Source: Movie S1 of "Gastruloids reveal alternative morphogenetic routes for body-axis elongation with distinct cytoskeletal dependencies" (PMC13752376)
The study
Gastruloids are aggregates of mouse embryonic stem cells, a model of posterior body-axis formation, normally grown floating. In the standard protocol 200 to 300 cells are aggregated for 48 h, then given a 24 h pulse of the Wnt activator CHIR99021. The authors place them on glass coated with extracellular matrix proteins and ask how the substrate affects their development.

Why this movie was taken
It compares coatings side by side. Four panels, labelled in the frames: laminin (top left), fibronectin (top right), collagen I (bottom left), collagen IV (bottom right). Cells are the SBN reporter line; red is the T/Bra (Brachyury) reporter, Bra-P2A-mCherry, used as a mesoderm and posterior marker. Grey is transmitted light, probably phase contrast. No inhibitor is mentioned. Filmed from day 4 to day 5 of culture, 37 frames; the frame interval is not stated and no clock is visible in the frames supplied. Scale bars 500 µm.

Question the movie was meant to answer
How do the shape of the gastruloid, the behaviour of cells around it and the distribution of T/Bra signal compare between the four coatings over this period?

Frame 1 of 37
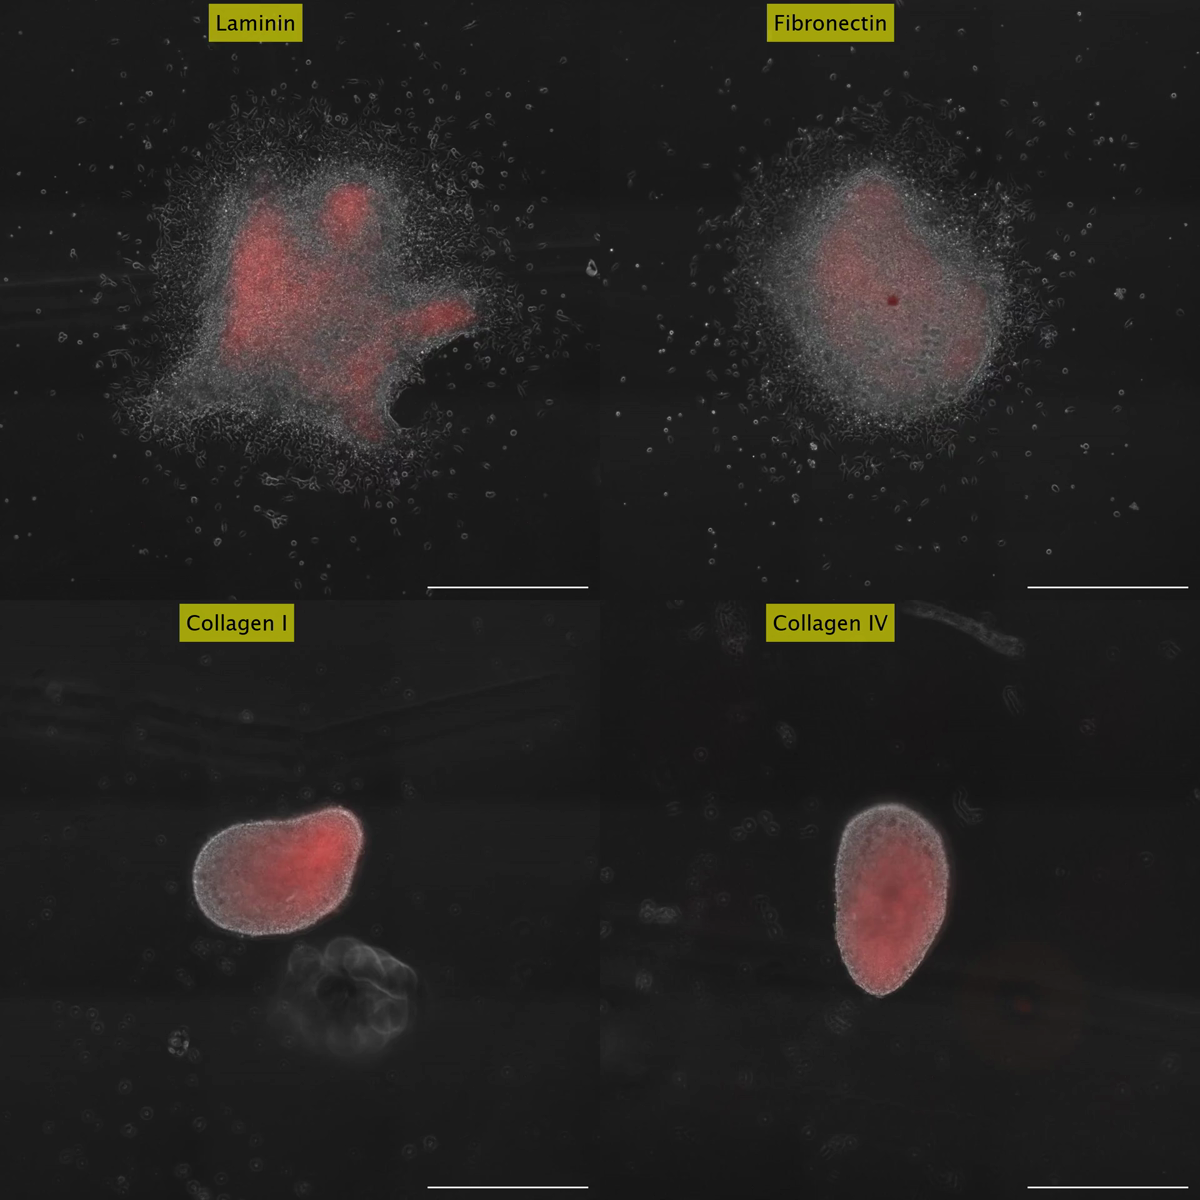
Gastruloids are aggregates of mouse embryonic stem cells. The CHIR pulse activates Wnt signalling, pushing cells out of pluripotency toward primitive-streak-like, T/Bra-expressing states. In floating culture, T/Bra normally gathers at one pole, which then elongates as a tailbud-like posterior end. Here the cells can also grip a substrate, probably through integrins, so the experiment asks whether adhesion to each matrix protein competes with the cell-cell cohesion that keeps the aggregate compact and able to form one axis.

By day 4 the coatings have already separated the gastruloids into two states. On laminin and fibronectin the tissue has attached and spread, shedding a wide halo of individual cells, as expected of mesenchymal, migratory cells. T/Bra stays mostly in the dense tissue: on laminin in several domains, some in protruding lobes, and on fibronectin as a weaker, broad zone with a small patch at one edge. On both collagens the gastruloid remains compact and smooth-edged, roughly 550 to 600 µm long. T/Bra is clearly polarised on collagen I, where the T/Bra-rich end is already narrower, with a shallow dip in one flank behind it; on collagen IV T/Bra is broader, reaching the narrower end and fading at the blunt one. Scarce collagen receptors could explain the compact state: mouse embryonic stem cells have low levels of one class of collagen-binding integrins, and without LIF they first adhere poorly to both collagens [PMC4348401]. Brightness also depends on tissue thickness, so reporter position is safer to compare than level.

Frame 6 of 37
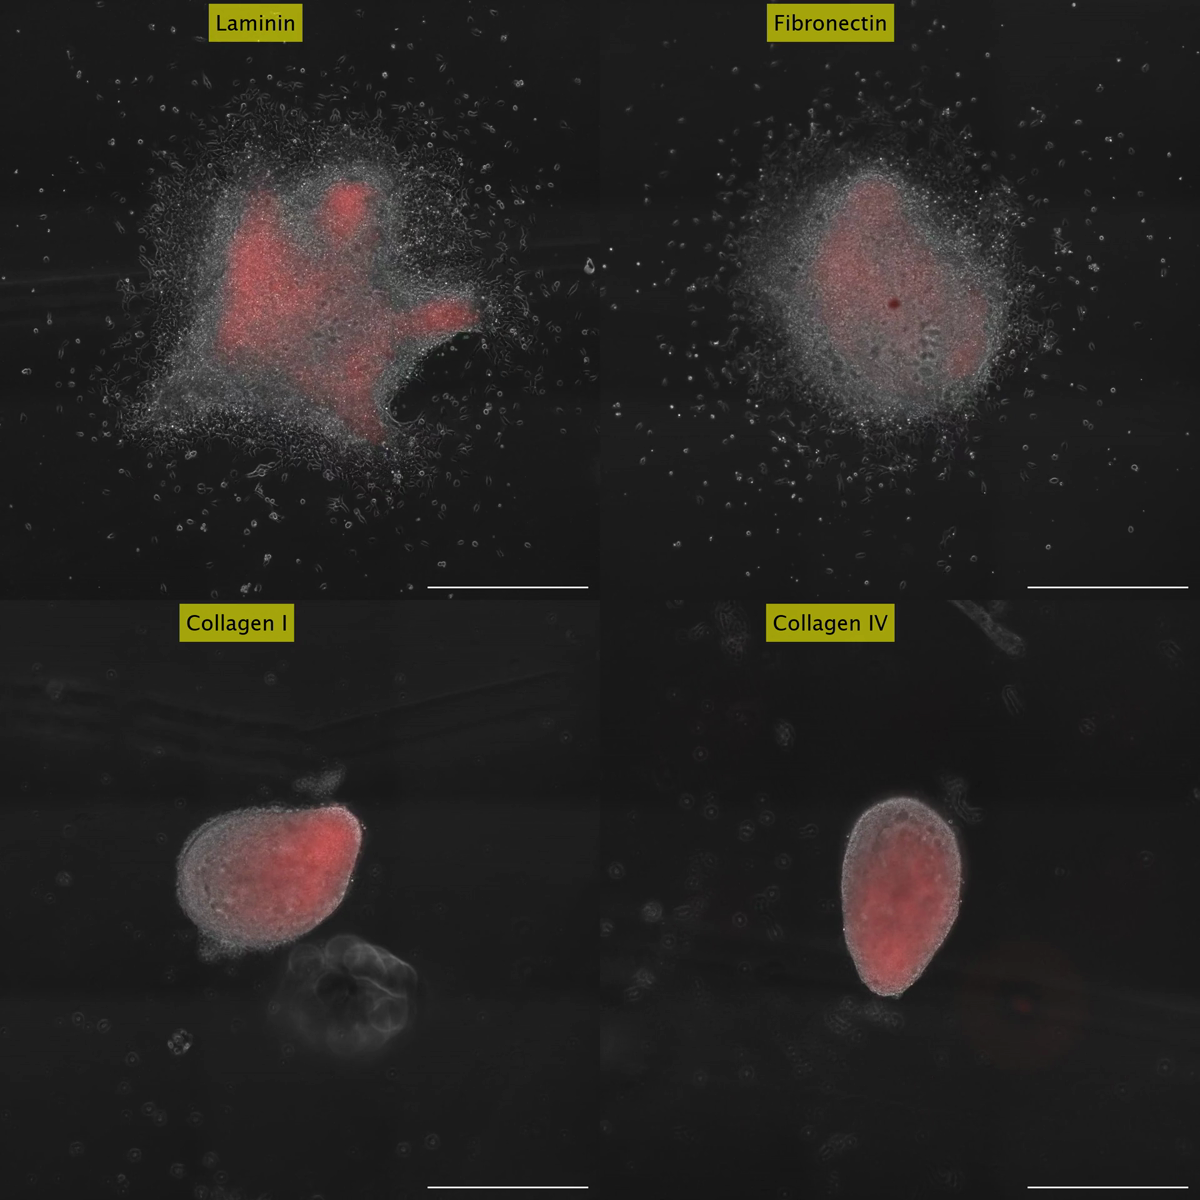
On collagen I the gastruloid is now growing unequally along its axis. Its T/Bra-poor end bulges outward, adding roughly 45 µm to its length, and the body widens by a similar amount, while the T/Bra-rich pole barely moves. Late in the interval the blunt end loses its smooth bright rim and turns grainy, with loose material along its flank. This may be the first shedding or attachment of cells there, which would mean adhesion to collagen I is weak or delayed rather than absent, but dead cells or a focus change could look similar. The collagen IV gastruloid grows by only about 20 µm in length and width and keeps its edge and T/Bra gradient, so it still behaves as a cohesive, nearly free aggregate.

On laminin and fibronectin, cells continue to populate the halo, and the dense tissue itself creeps outward, gaining about 10% in area on laminin and 6% on fibronectin. T/Bra domains persist on laminin, including the protruding lobes, and the tapered end of the largest domain edges outward by about 30 µm. On fibronectin T/Bra remains weak and broad. Spreading has therefore not erased the existing T/Bra pattern, and the halo cells show little reporter.

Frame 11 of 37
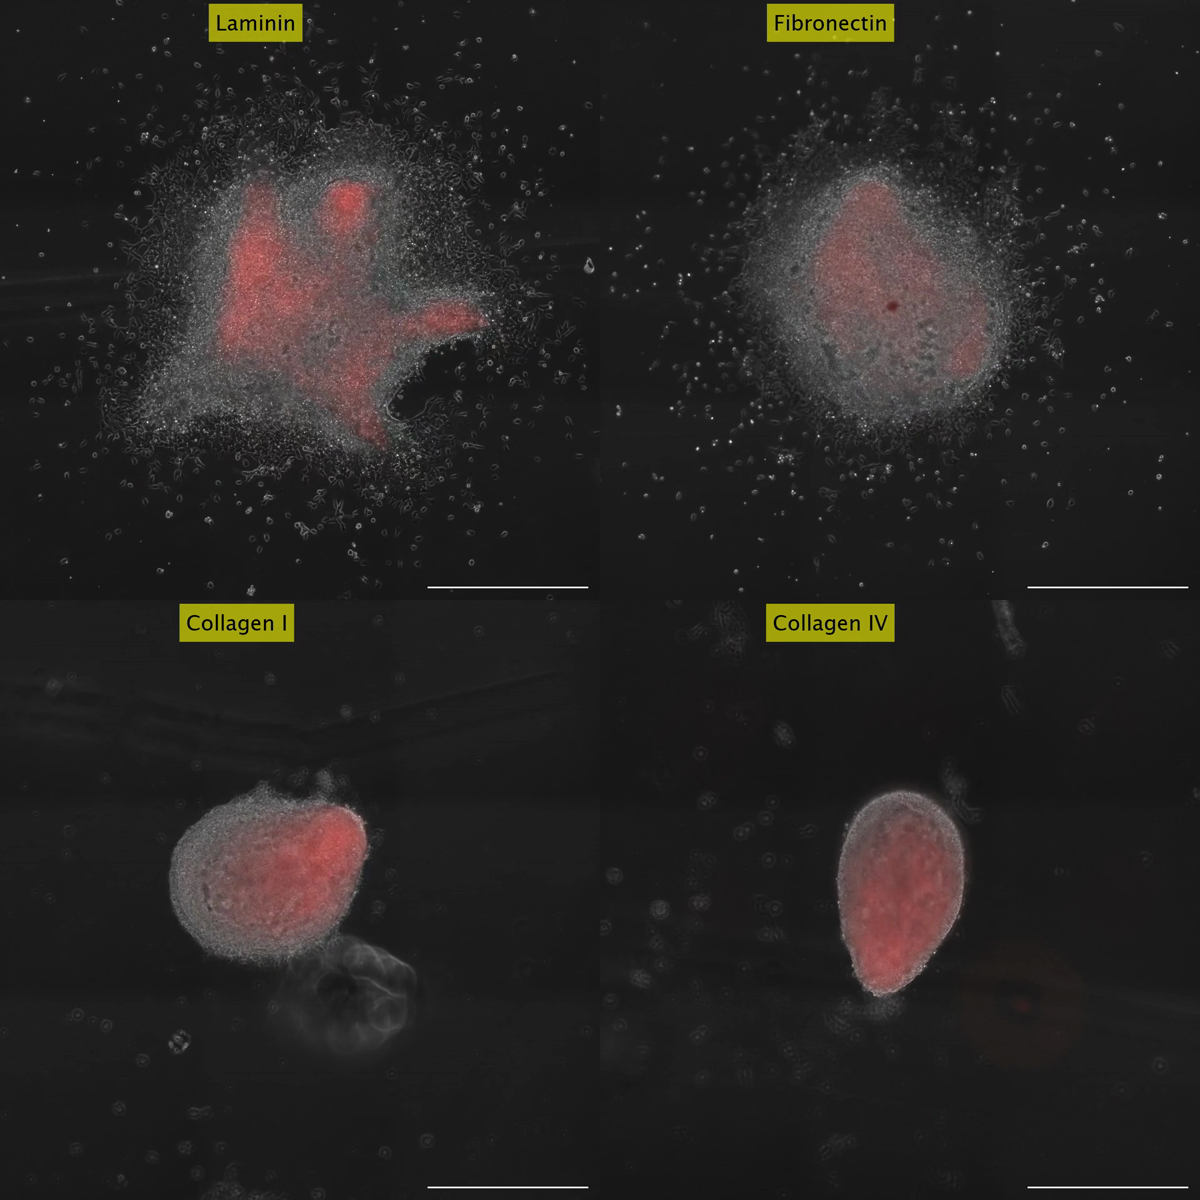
The T/Bra-poor tissue on collagen I is probably starting to flatten onto the substrate. Its blunt end broadens by about 70 µm across the axis and keeps its grainy margin, while the small irregular bulge seen earlier merges into the advancing edge and loose material appears on the opposite flank. The projected area has now grown by half since the first frame, against about a sixth on collagen IV. This favours weak, delayed attachment over debris or a passing focus change, although growth also contributes and no halo of single cells has formed. The T/Bra-rich pole stays narrow and now stands out as a blunt tip, so posterior-like cells may keep stronger cohesion or adhere less.

The collagen IV gastruloid gains only 20 to 25 µm in both length and width. The extra length is at the T/Bra-poor end, while the T/Bra-rich end stays where it was, so polarity is kept without spreading and without posterior outgrowth.

On laminin, the lateral T/Bra-positive lobe extends roughly 25 µm, and the tapered end of the largest T/Bra domain advances by a similar distance, suggesting that several posterior-like domains can grow out separately. Fibronectin tissue keeps its weak T/Bra domains and halo, with the edge patch slightly more distinct but no comparable protrusion.

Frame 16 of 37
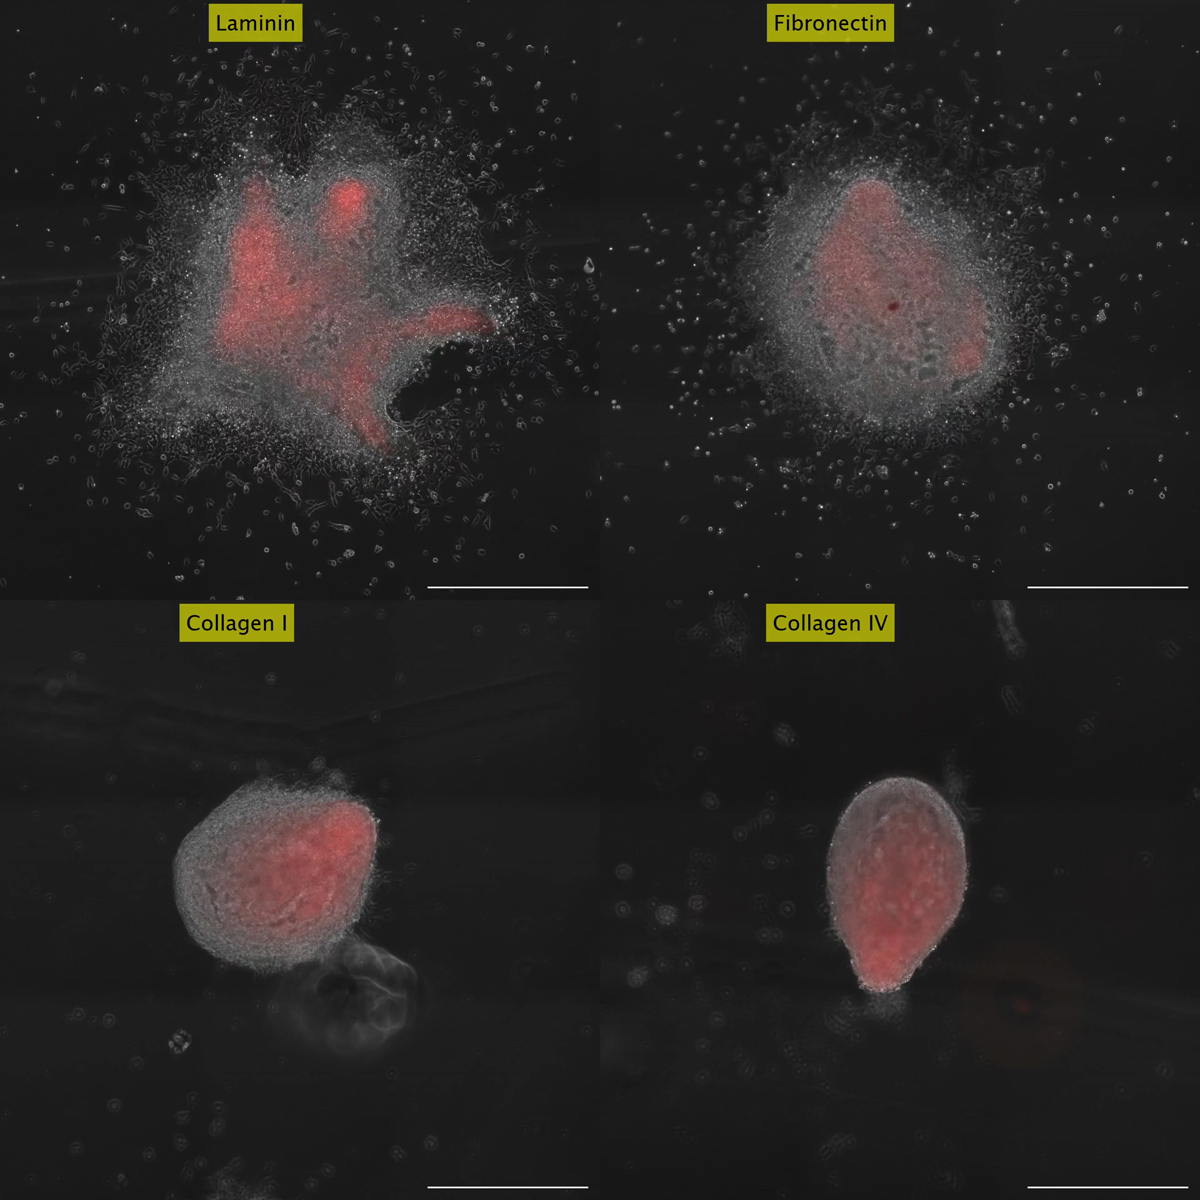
On collagen IV, growth is adding T/Bra-poor tissue while the T/Bra-rich pole stays put. The gastruloid gains about 30 µm in both length and width, but all the new length is at the blunt end. Because the body widens and the tapered end does not, the flanks look more drawn in above a T/Bra-rich tip. This is a clearer separation of pole from body, without the outward advance expected of tailbud-like elongation.

On collagen I, the T/Bra pole moves outward about 30 µm while the blunt end stops advancing and draws back slightly, so the blunt end is probably not firmly anchored, although the body still widens by nearly 40 µm. A fringe of cells now lines the flanks, and on the side next to the T/Bra pole some extend as thin, elongated forms beyond the edge. Some cells there can therefore probably reach and grip the substrate, even though they do not disperse.

On laminin, many halo cells are elongated, as expected of migrating mesenchyme. The largest T/Bra domain keeps edging outward at its tapered end, by about 20 µm, and the lateral lobe lengthens and narrows slightly. Round, refractile cells now cluster at the lobe's tip; they could be dividing, dying or loosening from the tissue. Fibronectin tissue shows more dark gaps in its core, perhaps from thinning, and a sharper T/Bra edge patch, but no lobe.

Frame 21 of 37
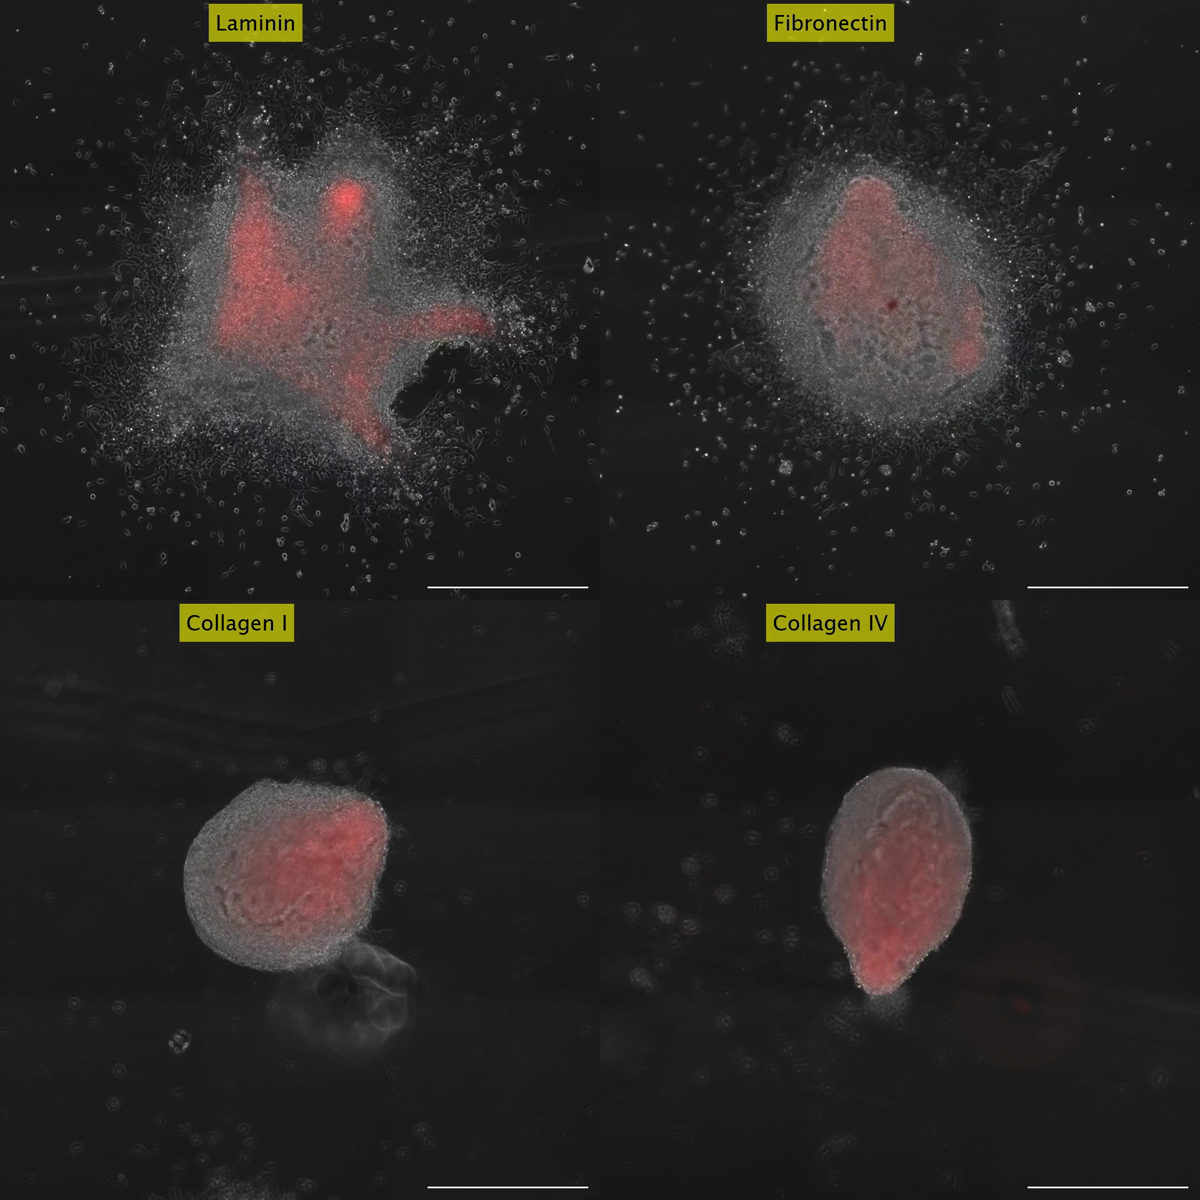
On laminin, the T/Bra domains are becoming more distinct. The compact patch stands out because its own reporter signal rises by about a fifth, while the weak signal between it and the largest domain hardly changes. Local T/Bra maintenance, or packing together of T/Bra cells, could do this. The largest domain tapers to a finer point whose bright part moves outward about 25 µm, and faint T/Bra now reaches beyond it. The lateral lobe lengthens only about 10 µm, while tissue and cells encroach on the gap beside it. Fibronectin tissue shows a milder version, with a sharper rounded T/Bra nub and edge patch still embedded in the sheet.

On collagen I, both ends shift about 20 to 30 µm toward the T/Bra pole with little net lengthening, and the body has almost stopped widening. The aggregate is moving as a whole, and its flank fringe thins, so the cells that reached out there have not founded a halo and any grip on the substrate is partial.

The collagen IV gastruloid lengthens roughly 40 µm, almost entirely at its T/Bra-poor end, and widens by nearly 30 µm. Its T/Bra-rich tip keeps its width and position, so this is still growth of the body and not posterior outgrowth. Curved internal contours sharpen, perhaps from tissue layering or a changed focal plane.

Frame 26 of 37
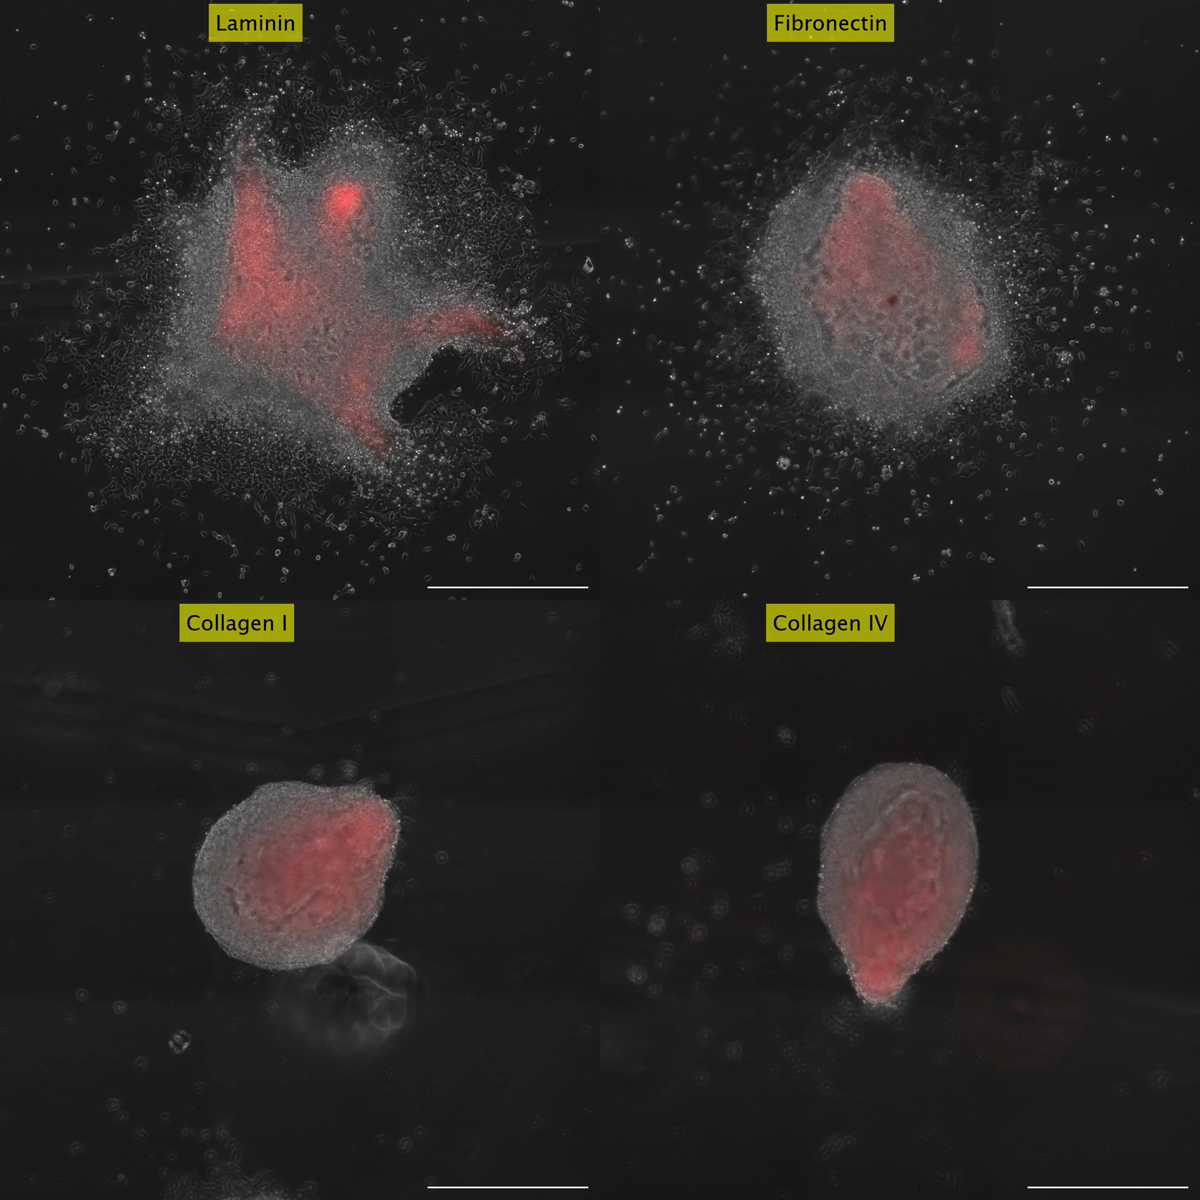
On collagen IV, the T/Bra-rich pole begins to move outward for the first time, by about 20 µm. It stays about as narrow as before while the body widens by 25 µm, so the pole forms a short nub. This is the first sign of posterior outgrowth here, although still far from a tailbud-like extension. On collagen I, both ends again move about 30 µm toward the T/Bra pole, so net lengthening is slight, but one flank turns concave behind the pole. Convergence or uneven growth could cause this. The flank fringe is now nearly gone and the edge is smoother, so the brief contact with the substrate is being lost.

On fibronectin, the T/Bra-poor rim creeps outward by 10 to 25 µm around most of the sheet. The T/Bra nub advances about 10 µm with it and grows brighter, and its border becomes clearer with dark gaps along it. The T/Bra-poor cells are probably the ones spreading.

On laminin, dense tissue continues to expand, by about 7% in area, and takes over ground that the halo held. The largest T/Bra domain pushes outward: its bright part reaches about 60 µm farther, with a faint T/Bra trail leading into a cluster of round cells beyond it. The compact patch persists. Signal in the lateral lobe weakens slightly as the lobe stretches, from reporter loss or thinning tissue, while the lower point keeps its signal.

